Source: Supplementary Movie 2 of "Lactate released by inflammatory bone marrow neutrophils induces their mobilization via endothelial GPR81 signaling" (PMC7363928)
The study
The authors work on mice and ask how neutrophils in the bone marrow respond metabolically to bacterial products, and whether the metabolite lactate affects neutrophil behaviour and the marrow blood vessels.

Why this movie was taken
To follow live neutrophils in the skull (calvarial) bone marrow of an anaesthetised mouse, from about 3 h after a lactate injection; a companion movie shows a PBS-treated control. The mouse is a chimera: an irradiated Sca-1-eGFP recipient given Ly6G-tdTomato (Catchup) marrow. Red: neutrophils. Green: Sca-1-eGFP, used to mark blood vessel endothelium (low in sinusoidal, high in arterial cells). Blue: second harmonic signal from bone. The paper says the imaged region includes the superior sagittal sinus, the central sinus of the calvaria; it is not labelled in the frames. Single panel, two-photon microscopy, maximum projection of 70-100 µm z-stacks. The printed clock runs from 0 to about 55 min over 78 frames (about 43 s apart on average; the methods state 30 s). Scale bar 100 µm.

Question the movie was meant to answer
Where are the neutrophils after lactate treatment, and do their number and position relative to the vessels change over time?

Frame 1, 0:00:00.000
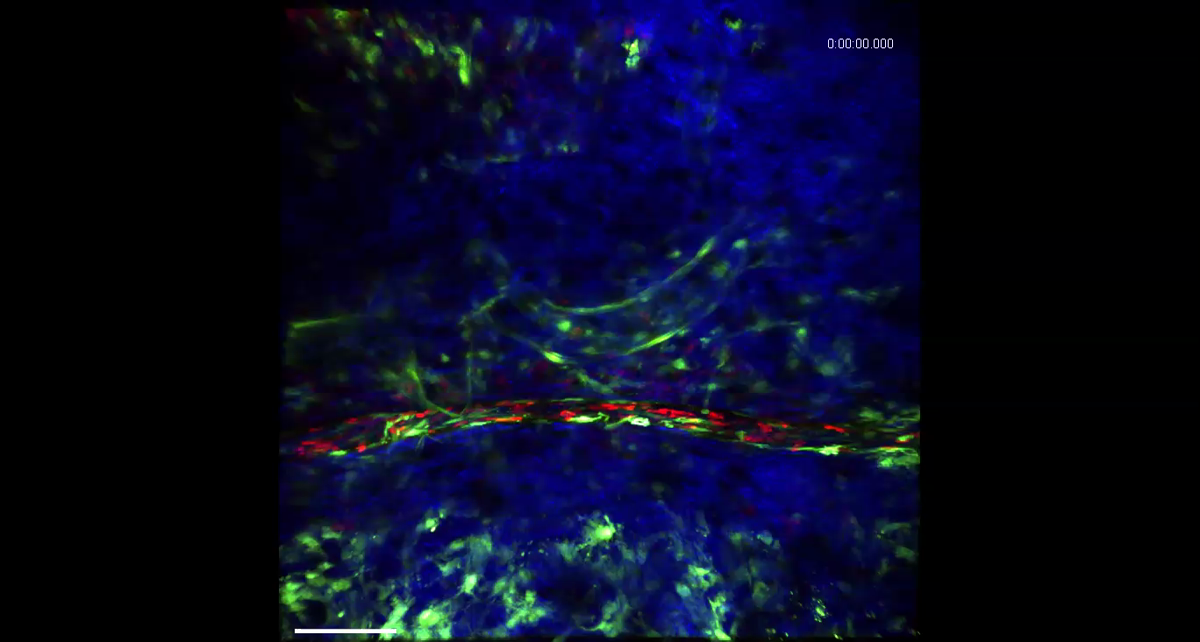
Skull bone marrow makes neutrophils in pockets between bone and stores mature ones there. In other work, CXCL12 from stroma acting on neutrophil CXCR4 holds them back, while CXCR2 signals favour release (PMC8202015), and leaving cells cross the thin sinusoidal endothelium into blood. The movie asks whether lactate, given about 3 h earlier, shifts this balance by acting on neutrophils, the vessel wall or both.

Because this is a chimera, the Ly6G-tdTomato neutrophils come from the donor, whereas Sca-1-eGFP marks surviving host cells. In other work arterial endothelium is Sca-1-bright and sinusoidal endothelium dim (PMC6015052), so the long, thin, bright strands near the centre are probably arterial vessels; the irregular clusters in the marrow probably include sinusoidal endothelium, Sca-1-positive stroma and perhaps blood cells. Bone matrix supplies the second harmonic signal.

At the start, neutrophils are already concentrated in one channel, roughly 20-35 µm wide, edged by Sca-1-eGFP cells and crossing the whole field. It may be the sagittal sinus, but it is narrow and flanked by bone on both sides, so a smaller vein or a suture is also possible. Gaps remain between groups of cells. Many are elongated along its axis, which fits cells crawling or held along a wall, though flow during scanning could also stretch them. Only faint, scattered neutrophils lie in the surrounding tissue. This fits mobilisation toward a vessel, but one projected frame cannot separate cells inside the lumen from cells around it, nor show that lactate put them there.

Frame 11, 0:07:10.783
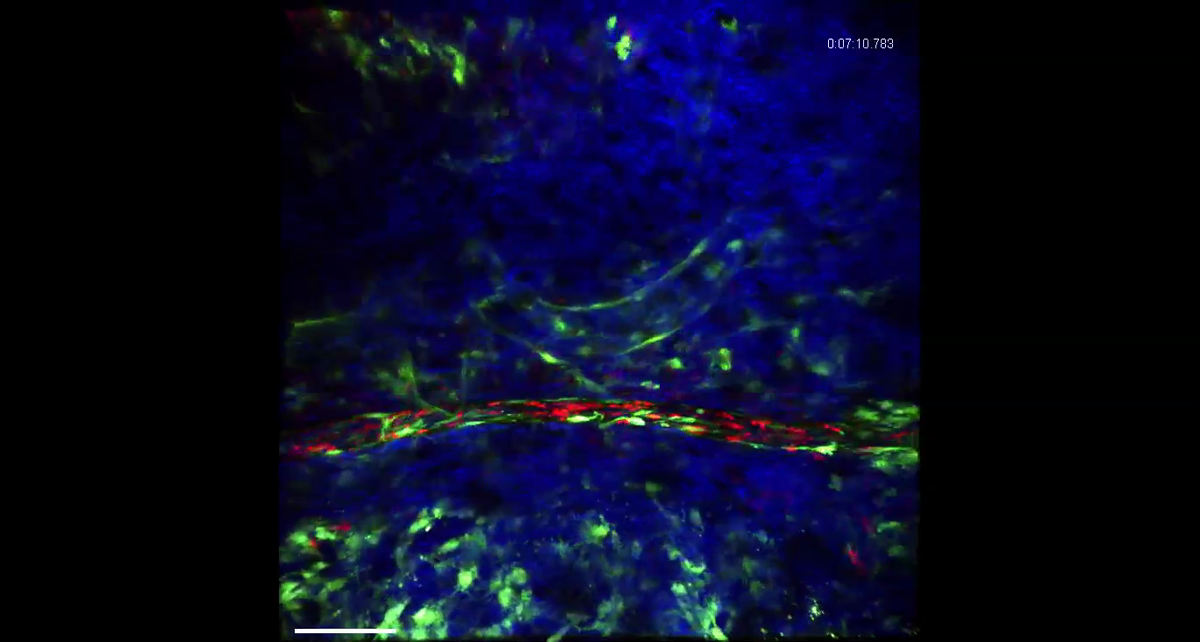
Neutrophils keep collecting in, or redistributing along, the channel while its Sca-1-eGFP borders stay in place. By seven minutes the central stretch holds a more continuous line of elongated neutrophils, and the gaps and bright groups have shifted lengthwise. The pattern changes only slightly from one frame to the next, 43 s later, which suggests cells crawling along the wall and adhering, probably through integrins and selectins; freely flowing blood cells would give an unrelated pattern each time. The cells are too crowded to track over long spans, so arrival and reshuffling cannot be separated.

In the marrow on the far side of the bone, a neutrophil becomes distinct at about 3 minutes and crawls roughly 20 µm farther from the channel by seven minutes, about 5 µm/min. A second one follows behind it. Nearby Sca-1-eGFP features fade or emerge too, so a depth shift may have helped reveal them, but their sideways movement is real migration, and it is away from the channel.

One Sca-1-eGFP cell near the channel changes shape and shifts roughly 25 µm beside steady vessel strands. Not every eGFP cell is therefore endothelium or stroma; this one is probably a surviving host leukocyte.

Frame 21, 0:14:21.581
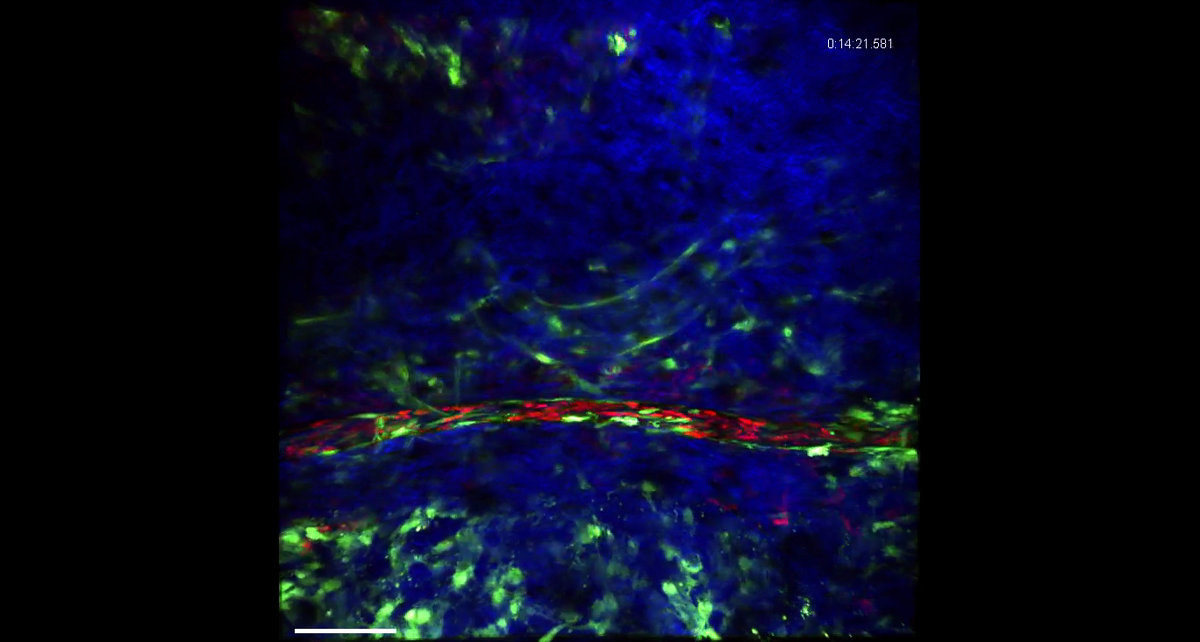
Neutrophils are now packing the channel more fully, so retention along this vessel seems to be outpacing loss. Between 7 and 14 minutes their signal fills gaps in the central stretch and extends down the far part of the channel, while the Sca-1-eGFP borders keep their spacing. Crawling cells held by adhesion would build up this way, but crowding still hides whether they come from the marrow, from blood or from elsewhere along the channel.

Fainter neutrophils also appear just outside the channel from about 9 to 10 minutes and persist. They may be approaching the wall, leaving it or lying deeper; no crossing is resolved. In the marrow beyond the bone, one elongated neutrophil creeps away from the channel and then dims, so movement there is not uniformly toward the vessel.

The shape-changing Sca-1-eGFP cell stretches and leaves its position within a few minutes, and others appear or vanish nearby while the long vessel strands stay put. This strengthens the view that some eGFP cells are motile host leukocytes.

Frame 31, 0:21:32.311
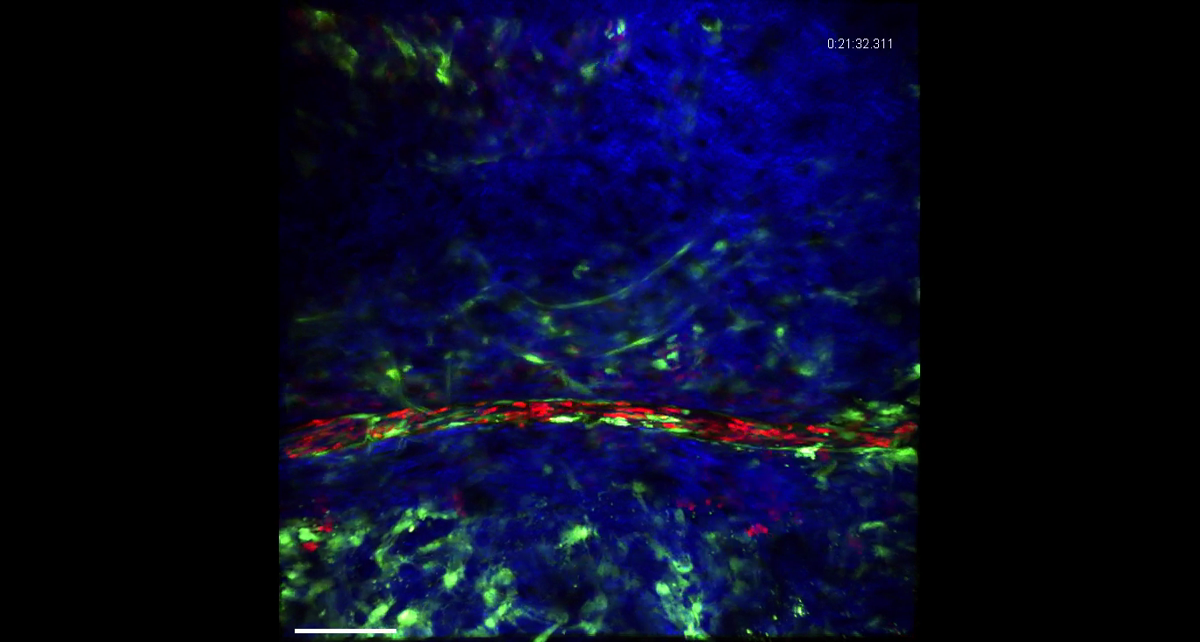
Neutrophils still accumulate in the channel, but the build-up is now mainly at its ends. The crowded middle keeps its density, while separate elongated neutrophils become distinct at both ends, so retention continues to outpace loss along the vessel as a whole. Adhesion and slow lengthwise crawling would produce this. The tissue drifts about 10 µm along the channel, but the gain remains when the same stretch is followed; a small focus change could still add to it.

In the marrow beyond the bone, small groups of neutrophils sharpen from about 16 minutes and stay. One group ends slightly farther from the channel, so there is still no visible stream into the vessel.

Between the channel and the arterial-like strands, Sca-1-eGFP cells travel at roughly 7 µm/min from about 18 minutes and gather beside a bright eGFP cell, among faint neutrophils. Another eGFP cell keeps remodelling its outline almost in place. These are probably host leukocytes patrolling the perivascular tissue; whether lactate or a local cue attracts them is unknown.

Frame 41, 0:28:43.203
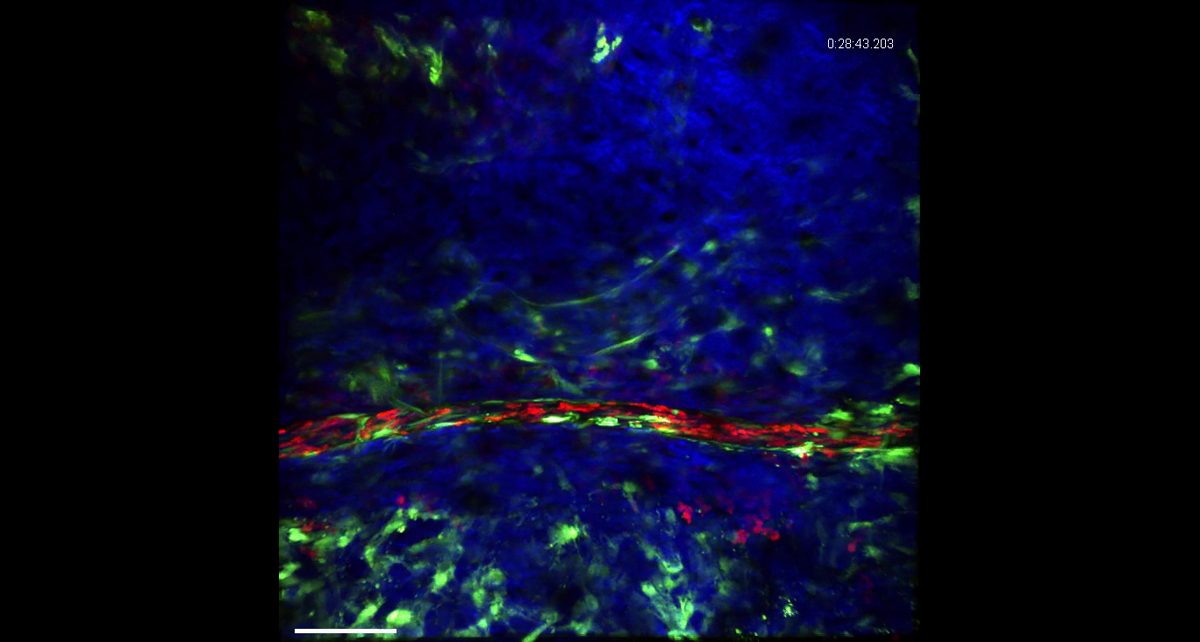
Neutrophils are now gathering in the marrow beyond the bone as well as filling the far end of the channel, where their signal grows by more than a third while the middle thins somewhat. Lengthwise crawling from the middle may supply part of that gain. In the marrow, small groups enlarge into clusters of rounded cells, most clearly from about 25 to 27 minutes, and isolated neutrophils become distinct nearby; the area they cover roughly doubles. Neighbouring Sca-1-eGFP clusters change little, so a depth shift alone is a weaker explanation, though cells may be moving up from deeper marrow. The clusters do not advance toward the channel, and no crossing is resolved. The marrow may be supplying neutrophils locally or holding them at a shared cue; this movie cannot say which.

The eGFP cell that had been remodelling in place now migrates beside the arterial-like strand, covering about 60 µm in seven minutes, even though the tissue drifts the opposite way. The earlier eGFP gathering largely breaks up by 25 minutes, with one cell appearing along the neighbouring strand and then fading. That gathering was therefore transient, consistent with patrolling host leukocytes rather than lasting recruitment.

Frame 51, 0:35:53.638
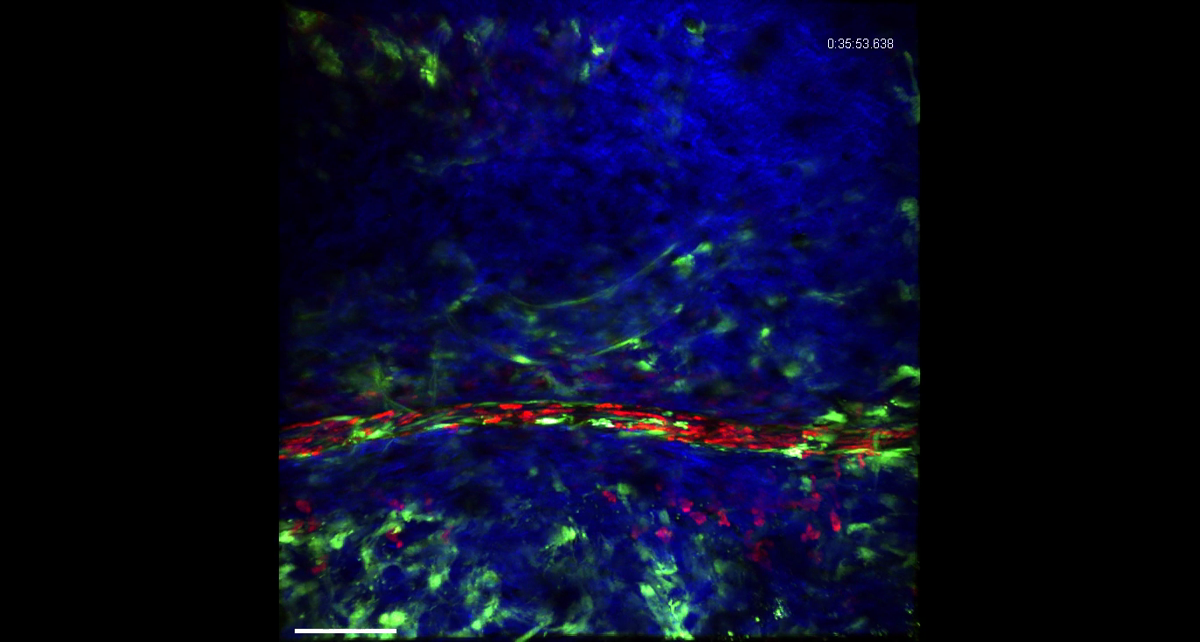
Neutrophils now stretch out from the channel's border near its far end and move away from it into the marrow. From about 31 to 32 minutes thin neutrophils lie across or against the Sca-1-eGFP border, next to a bright eGFP patch; they lengthen away from it over the next minutes, and by 36 minutes the leading ones have rounded up about 70 µm from the border, with others strung behind. The trail therefore runs outward, the reverse of what release into this vessel would look like. Cells may be leaving the channel for the marrow, travelling along a small side vessel, or emerging from above or below it; projection cannot show whether a wall is crossed. Farther out, one neutrophil also travels away at roughly 8 µm/min, while the older clusters loosen into separate cells without a shared direction. Altogether the marrow neutrophils cover clearly more area than at 29 minutes.

The channel stays crowded with elongated neutrophils whose arrangement shifts lengthwise, without a clear net gain, so any loss to the marrow is small or is replaced.

One Sca-1-eGFP cell moves steadily along the upper arterial-like strand, about 40 µm in seven minutes, brightening and broadening as it nears another eGFP cell. The strand itself barely moves, so this is real migration, probably by a host leukocyte using the vessel surface or its surrounding matrix as a track.

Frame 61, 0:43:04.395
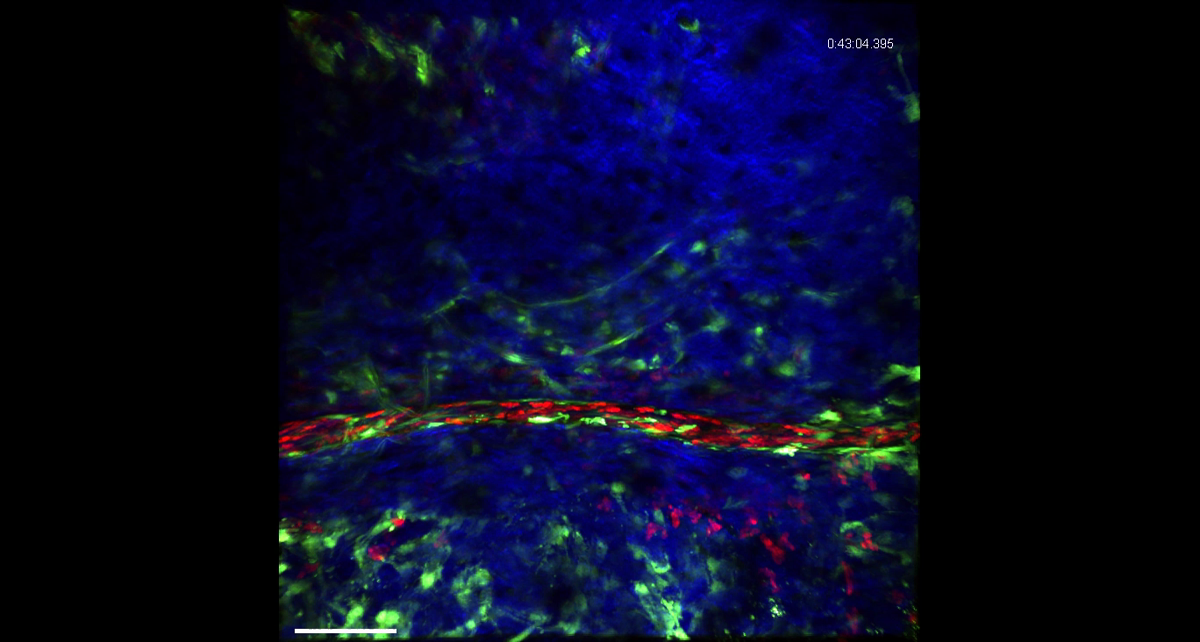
Neutrophils near the channel's far end keep moving outward into the marrow, while those elsewhere roam without a common direction. The leading group, which had come from near the border, travels about 50 µm farther in seven minutes, reaching more than 120 µm from it as an elongated file. Behind it, from about 39 minutes, new neutrophils stretch out from beneath the Sca-1-bright patch on the border, and one pulls clear and starts away at about 5 µm/min. Repetition along the same route suggests a preferred path, perhaps a matrix track, a side vessel or a chemokine source, rather than random roaming or focus change alone. Direct passage through the wall is still not resolved. The total marrow signal hardly changes, so this is mostly spreading.

The channel remains occupied by elongated neutrophils, though by 43 minutes the stretch toward its far end shows slightly more gaps between cells. The change is under a tenth, so lengthwise redistribution, modest loss or a small focus change could each explain it.

By the upper strand, the migrating Sca-1-eGFP cell meets a second one that stays put, then passes on within about four minutes and dims, so their contact was brief. Near the lower strand, other eGFP cells appear, cluster and stretch into thin, curved forms, again consistent with motile host leukocytes probing perivascular tissue.

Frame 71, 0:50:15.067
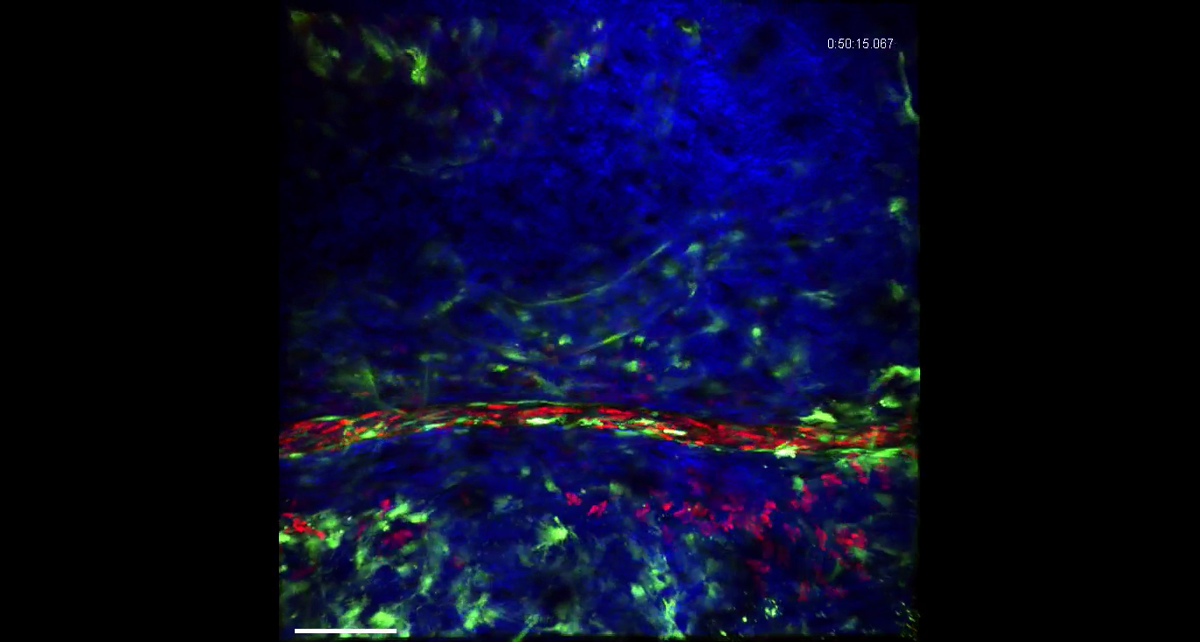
Neutrophils in the marrow beyond the bone are increasing quickly again: the area they cover nearly doubles in seven minutes. They form a loose band roughly parallel to the channel, and near its far end more cells continue to move outward. The one that had just pulled clear of the border crawls about 25 µm farther from it in under four minutes, about 7 µm/min, while others become distinct close behind the Sca-1-bright patch. Some cells within the band move the other way or stay still, so outward spread is a local bias, not a uniform flow. Arrival from the channel region would explain part of the increase; cells rising from deeper marrow, or a slow depth shift, may explain the rest. Crossing of the wall itself is not resolved.

The channel stays full of elongated neutrophils, and the stretch that looked slightly gappy at 43 minutes is more continuous again. That favours lengthwise redistribution over loss, and shows that the marrow gain does not empty the channel.

Between the arterial-like strands, an elongated Sca-1-eGFP cell becomes compact and moves about 35 µm away from the channel in six minutes. Other small eGFP cells appear beside the lower strand. The strands stay put, so these are probably host leukocytes still patrolling, with no shared direction.

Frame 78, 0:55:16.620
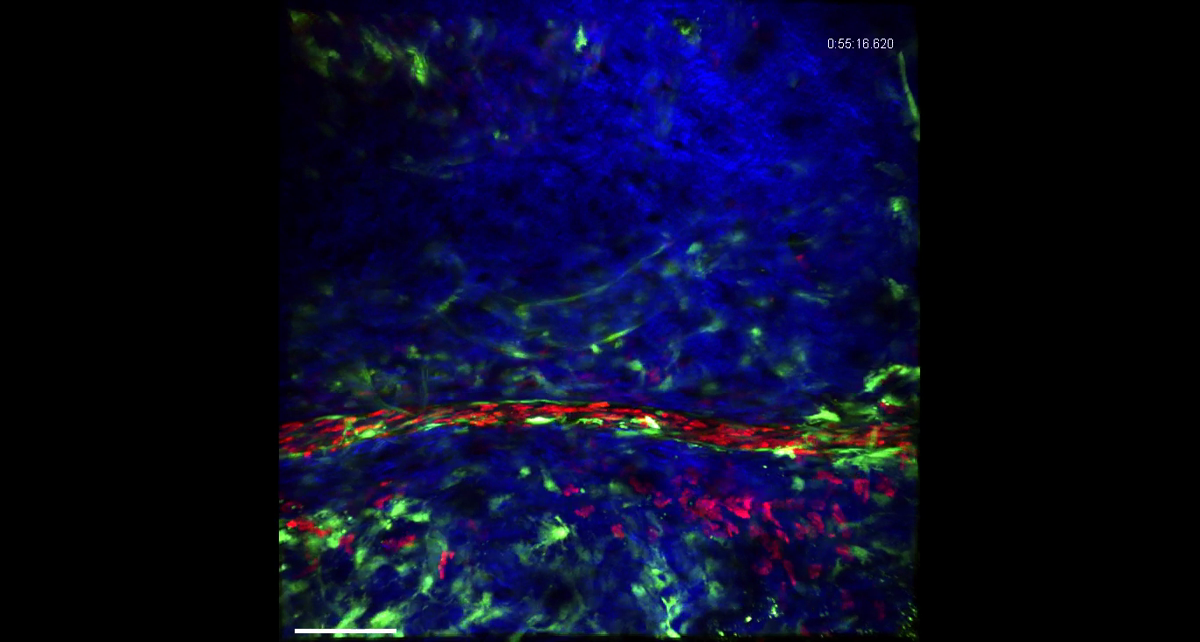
Neutrophils are still increasing in the marrow beyond the bone, while those in the channel stay put as a population. The marrow signal grows by roughly 40% in five minutes, and more of it now lies close to the border. The loose band separates into distinct cells by about 53 minutes, then part of it tightens into a brighter cluster. Near the channel's far end another neutrophil stretches out from under the Sca-1-bright patch and rounds up about 30 µm from the border, repeating the outward route seen earlier. Crawling, arrival from the channel region and movement between depths probably all contribute; passage through the wall is not resolved.

On the channel border, an elongated eGFP cell shortens and shifts about 20 µm lengthwise, mostly within three minutes, while a bright neighbour holds still. It is probably a host leukocyte crawling along the wall, so not every eGFP cell at this border is fixed endothelium.

Over 55 minutes, the channel's neutrophil signal about doubled, nearly all in the first 28 minutes, and then held, while the marrow population rose from almost none. That fits sustained retention along the vessel plus spread into nearby marrow. In the companion PBS movie a similar channel holds only a few neutrophils, which supports a lactate effect but compares single fields in different mice.

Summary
Bone marrow stores mature neutrophils and, in other work, releases them across thin-walled sinusoids when retention signals weaken. Here donor Ly6G-tdTomato neutrophils already occupied one narrow channel, bordered by Sca-1-eGFP cells and possibly the sagittal sinus, at time zero. Their signal about doubled by 28 minutes, filling gaps first in the middle and then at the ends, and stayed near that level to 55 minutes. The pattern changes slowly from frame to frame, so these elongated cells are adhering or crawling, not flowing freely.

In the marrow beyond the bone, almost no neutrophils were visible at first. A few appeared from 3 minutes, small groups from about 9 to 16, and clusters by 27. From about 31 minutes neutrophils repeatedly stretched out from the channel's border near its far end and crawled away from it, and the marrow population kept rising to 55 minutes. Meanwhile, motile Sca-1-eGFP cells, probably host leukocytes, moved among the more stable vessel strands.

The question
The movie answers partly. Neutrophils are concentrated along the channel throughout; they cover about 13% of it at the start, 19% at 14 minutes and 25% at 28 minutes, then hold at 23-26%. Neutrophils in the marrow on one side increase from almost none to many. Near the channel's far end their visible movement is away from the border, at roughly 5-8 µm/min and sometimes faster; elsewhere it has no common direction. No stream of marrow neutrophils into the channel is seen in this hour, so any lactate-driven entry would have happened before imaging or out of view.

The companion PBS movie shows a similar channel with only a few neutrophils, covering about 1% or less, which supports more neutrophils along the vessel after lactate. The fields and mice differ, so replicates must carry that claim. The true number is uncertain: tissue drifts roughly 45 µm along the channel, some strands fade and the bone signal brightens by nearly a fifth, so a slow depth shift could reveal cells. Projection cannot separate lumen from wall.

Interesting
First, neutrophils leave the channel's border along one route, beside a Sca-1-bright patch, and spread into the marrow. I am confident of the direction, but not of whether they cross the wall, follow a side vessel or come from another depth. In other work aged neutrophils return to marrow through CXCR4 (PMC6767022), so return is one possibility. Intravascular dextran with full z-stacks would place each cell inside or outside the lumen, and blocking CXCR4 would test return.

Second, some Sca-1-eGFP cells crawl, change shape and briefly meet beside arterial-like strands. They probably are host leukocytes that survived irradiation, such as T cells or macrophages. Motility is fairly certain; identity is a guess. Staining for CD3, F4/80 and CD31 after imaging would test it.

Third, the channel fills for about 28 minutes and then plateaus, even while cells appear to spread from its border. This could mean that adhesion sites saturate, or that arrival balances departure. I am fairly confident of the plateau. A photoconvertible neutrophil reporter would measure turnover in the channel, and blocking integrins or selectins would test adhesion.

